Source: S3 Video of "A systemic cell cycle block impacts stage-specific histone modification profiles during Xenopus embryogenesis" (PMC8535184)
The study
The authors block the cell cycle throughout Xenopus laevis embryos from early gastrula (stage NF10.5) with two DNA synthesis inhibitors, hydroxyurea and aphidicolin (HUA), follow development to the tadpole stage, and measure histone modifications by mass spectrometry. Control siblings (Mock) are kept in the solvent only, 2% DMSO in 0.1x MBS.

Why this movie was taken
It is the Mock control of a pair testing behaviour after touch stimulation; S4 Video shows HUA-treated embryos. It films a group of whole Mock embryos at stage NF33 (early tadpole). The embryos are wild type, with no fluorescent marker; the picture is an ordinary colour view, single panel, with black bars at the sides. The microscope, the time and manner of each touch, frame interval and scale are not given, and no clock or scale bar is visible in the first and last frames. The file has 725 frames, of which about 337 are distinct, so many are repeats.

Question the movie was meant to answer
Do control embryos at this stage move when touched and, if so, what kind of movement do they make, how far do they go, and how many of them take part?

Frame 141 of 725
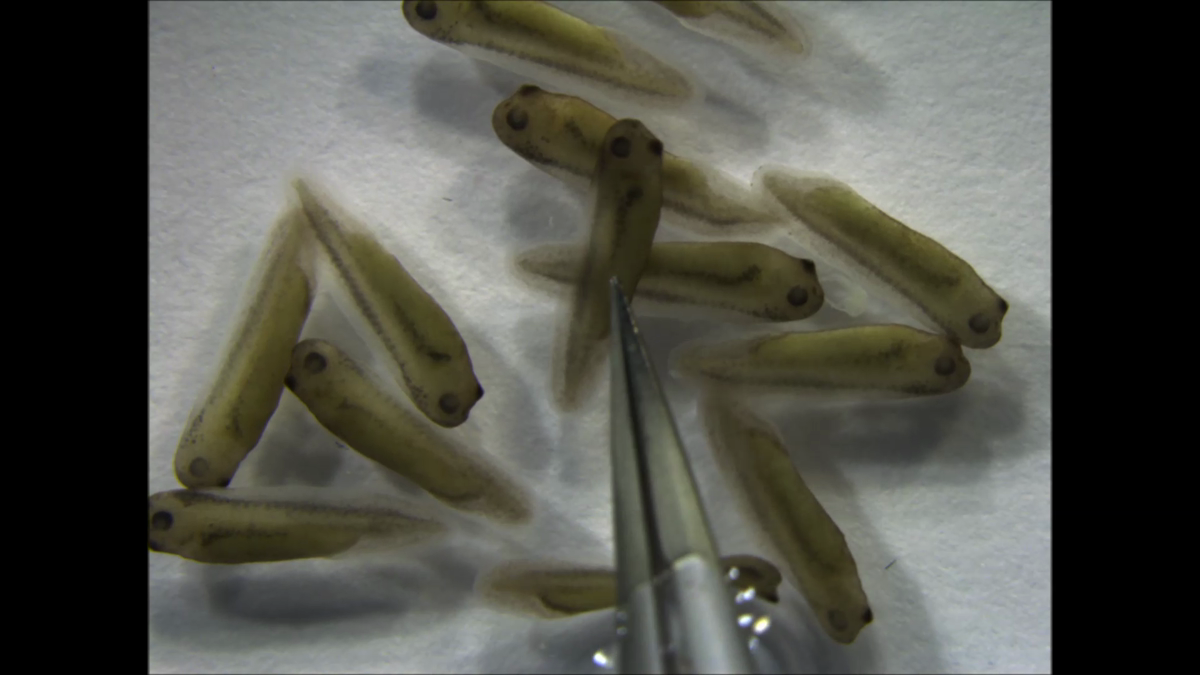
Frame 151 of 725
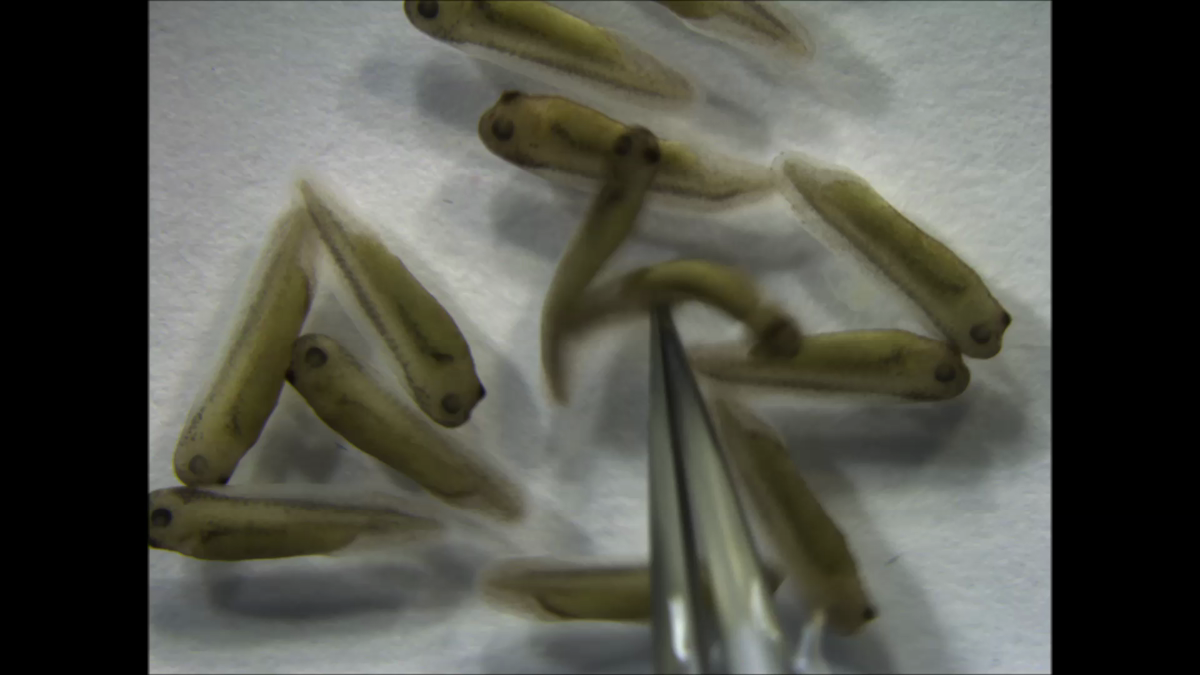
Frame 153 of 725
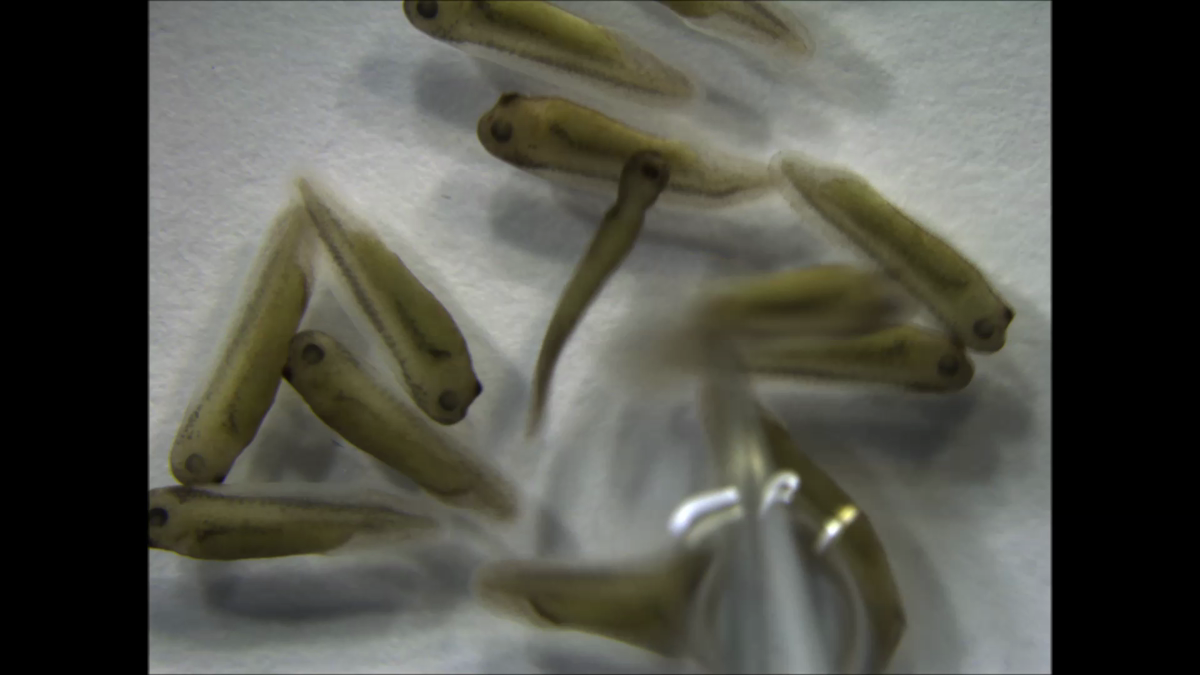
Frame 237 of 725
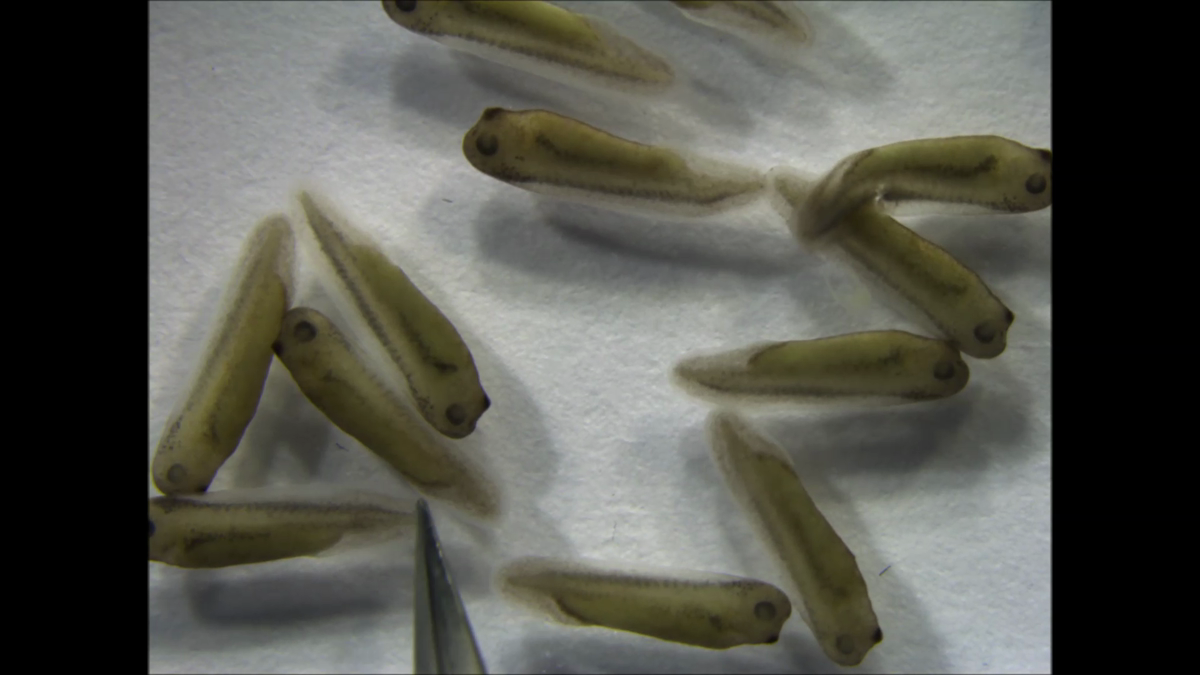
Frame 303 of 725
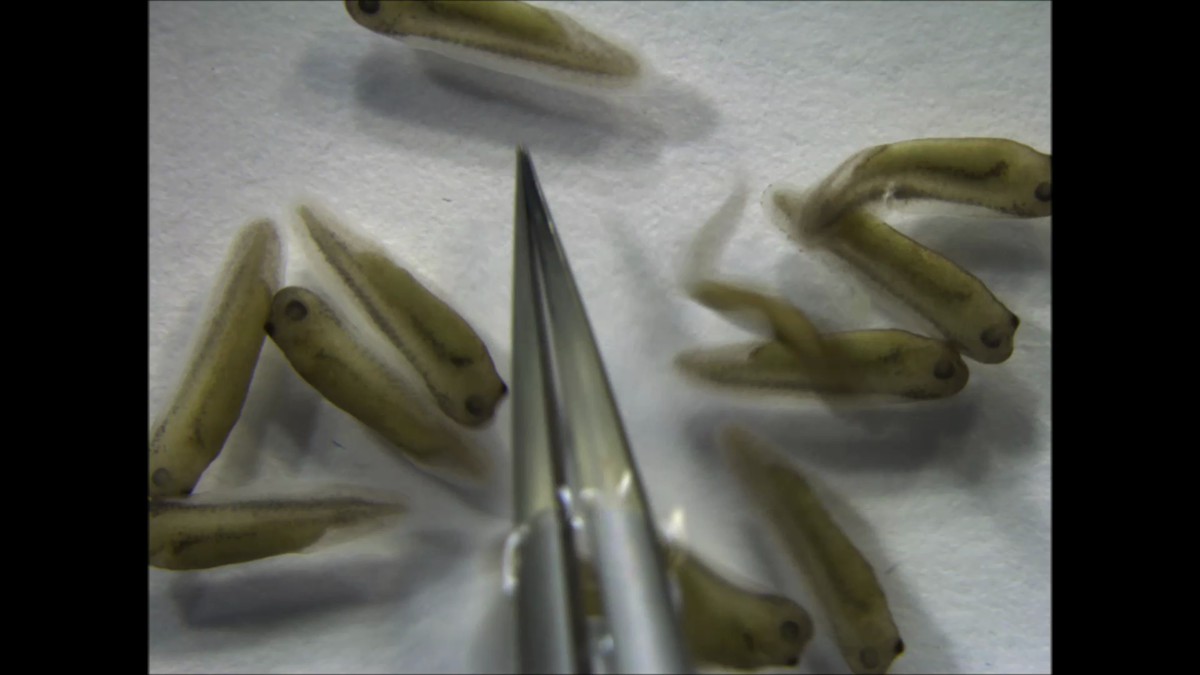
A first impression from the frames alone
Unbent resting embryos creep slowly head-first, each along its own axis, which suggests cilia-driven gliding rather than stirred water. Seen: straight, sharp embryos keep shifting between touches while a small mark on the dish floor stays in place in the close-ups, so the camera and dish are not drifting. Each shift is mainly toward the animal's own head. The left-central pair lie side by side facing opposite ways and slide past each other from 62 to 454, one toward lower right and one toward upper left, by about a third and more than half of a body length respectively. The upper-edge embryo creeps left toward its head by more than half a body length between 1 and 496, while the lower, lower-right, lower-left and left-edge embryos also move headward in different directions. The creep continues with no forceps in view (62 to 104). The upper-left embryo keeps moving headward after the forceps leave it (661 to 723), although note 13 says it stopped and the notes generally credit stirred water. Established: at these stages the Xenopus epidermis carries multiciliated cells that beat and drive surface fluid from head toward tail, and embryos can glide by this means. Inference: neighbours moving in opposite headward directions are hard to get from one current, so most of the background motion is probably ciliary thrust. If so, the controls show a second, muscle-independent kind of movement that must be kept apart from touch-evoked swimming when they are compared with cell-cycle-blocked siblings, whose multiciliated cell number or function might differ.

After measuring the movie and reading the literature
Control embryos glide head-first; cell-cycle-blocked ones barely move
Between touches, 11 of 12 tracked control frog embryos slid slowly toward their own heads, as known for ciliated tadpole skin, while cell-cycle-blocked embryos in one companion movie showed little or no such glide, for reasons not tested.

Resting control embryos do creep head-first. With no forceps in view (frames 59-111), 11 of 12 tracked embryos move toward their own head, on average 15 px per 100 frames, about three times the mean sideways motion, while the floor stays fixed to about 1 px. Shuffling body axes almost never reproduces this (p = 5e-5). One shared headward speed fits better than uniform, radial or affine flow, although it leaves over half the variance unexplained. The antiparallel pair is the cleanest case: neighbours slide past each other, each head-first. Sideways motion fades in the window but headward motion hardly does, as expected if decaying stirring lies over steady self-propulsion. A second window gives 10 of 10, but one is pushed by the forceps and nearly all are the same animals. One embryo mostly swings sideways, one moves as much sideways as forward, and those with blocked heads barely move. The late claim (661-723) is not used, because the floor mark shifts.

The direct tests of cause, paralysis, deciliation or beads, cannot be done on this movie. Ciliary gliding is nevertheless the best explanation, because it is a known behaviour: anaesthetised X. tropicalis embryos glide forward through ciliary beating, and Xenopus embryos with defective skin cilia lose their 'typical forward-sliding movement'. The control finding is therefore ordinary biology, though unmentioned in the source passages I read.

What may be new is the contrast. In the quiet stretches of S4, HUA embryos show no headward bias: 11 of 17 (mean 0.20 px per 100 frames) and 7 of 15 (mean -0.30). The video is not frozen and swimmers still enter. The loss is not shown to be complete: HUA embryo 10 advances a little in the quiet window and about 25 px later, while a swimmer and forceps are present, and a fairly separate embryo's head patch creeps about 8 px headward over some 320 frames, again with forceps in view. That is well below the control rate but not zero. I therefore claim strong reduction in one movie, not absence.

Why it is reduced is untested. HUA embryos are curved, stunted, more crowded and less viable; frame rate and magnification are not given; there is one dish per condition. If ciliary thrust is weak, the paper's statement that HUA multiciliated cells are fully differentiated, based on alpha-tubulin staining, would hold for a marker and not for function. Dye or bead flow, MS222 gliding on agarose, and acetylated-tubulin counts and polarity in Mock, HUA and washout embryos would settle it.

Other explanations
1. Stirred water from forceps or swimmers. For: a decaying sideways part, clearest in L and D; the forceps left only a few frames before. Against: opposite headward motion side by side, axis-shuffle p = 5e-5, flow-only models fit worse. As main cause: 0.06; as a minor contributor: likely.

2. Outward spreading of the cluster. For: many heads point outward. Against: embryo B moves toward the centre; uniform + radial R2 0.16. 0.01.

3. Camera or dish drift. Floor patches fixed to about 1 px/100fr. Excluded in the two windows.

4. Small muscle twitches. Against: steady motion, straight bodies; not directly excluded without paralysis. 0.03.

RIVALS FOR THE HUA STILLNESS (none excluded except frozen video): crowding, more floor friction or body curvature, poor health, different playback rate or magnification, different batch. Against crowding alone: embryos with free heads also stay put. Against frozen video: no exact duplicates in the quiet windows, swimmers enter.

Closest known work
PMC9988884 (passages opened; X. tropicalis): embryos 'slowly glide forward' by ciliary beating, assayed under MS222 on agarose; ccny/l1 or lrp6 morphants lose 79-85%. Same: head-first, muscle-independent gliding and its loss. Differs: species, anaesthesia, no cell-cycle block.

PMC10147948 (passages opened; Xenopus): SUV4-20H double morphants fail to show the 'typical forward-sliding movement over ground'; dye flow impaired. Same: behaviour and its loss. Differs: methyltransferase knockdown, not HUA.

PMC13144160 (word search): HUA at gastrulation; no text hit on cilia or gliding. PMC4741028 (word search): basal body review, no gliding data found. PMC12110593 (word search): no gliding match.

Left as new: only the possible loss of gliding in HUA-arrested embryos; the Mock gliding is known.

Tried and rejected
The first long-range tracker jumped on some patches when forceps or neighbours crossed; used only for coarse tracks. Drift, uniform, radial and affine flow tested. Frozen-frame explanation of HUA stillness rejected: 0 exact duplicates in three quiet windows. All HUA patches shift by about (-2,-8) px at frame 141, a common shift, so that frame is not used. HUA embryos 6, 9 and 17 are displaced 50-70 px by 171 after swimmer or forceps disturbance, so only quiet windows count. HUA patch matches at 271, 421 and 541 are disturbed. My earlier wording that an 'isolated' HUA embryo stays put was too strong: its mid patch returns within 1-2 px at 391 but it is near neighbours, its head patch moves, and forceps are in view.

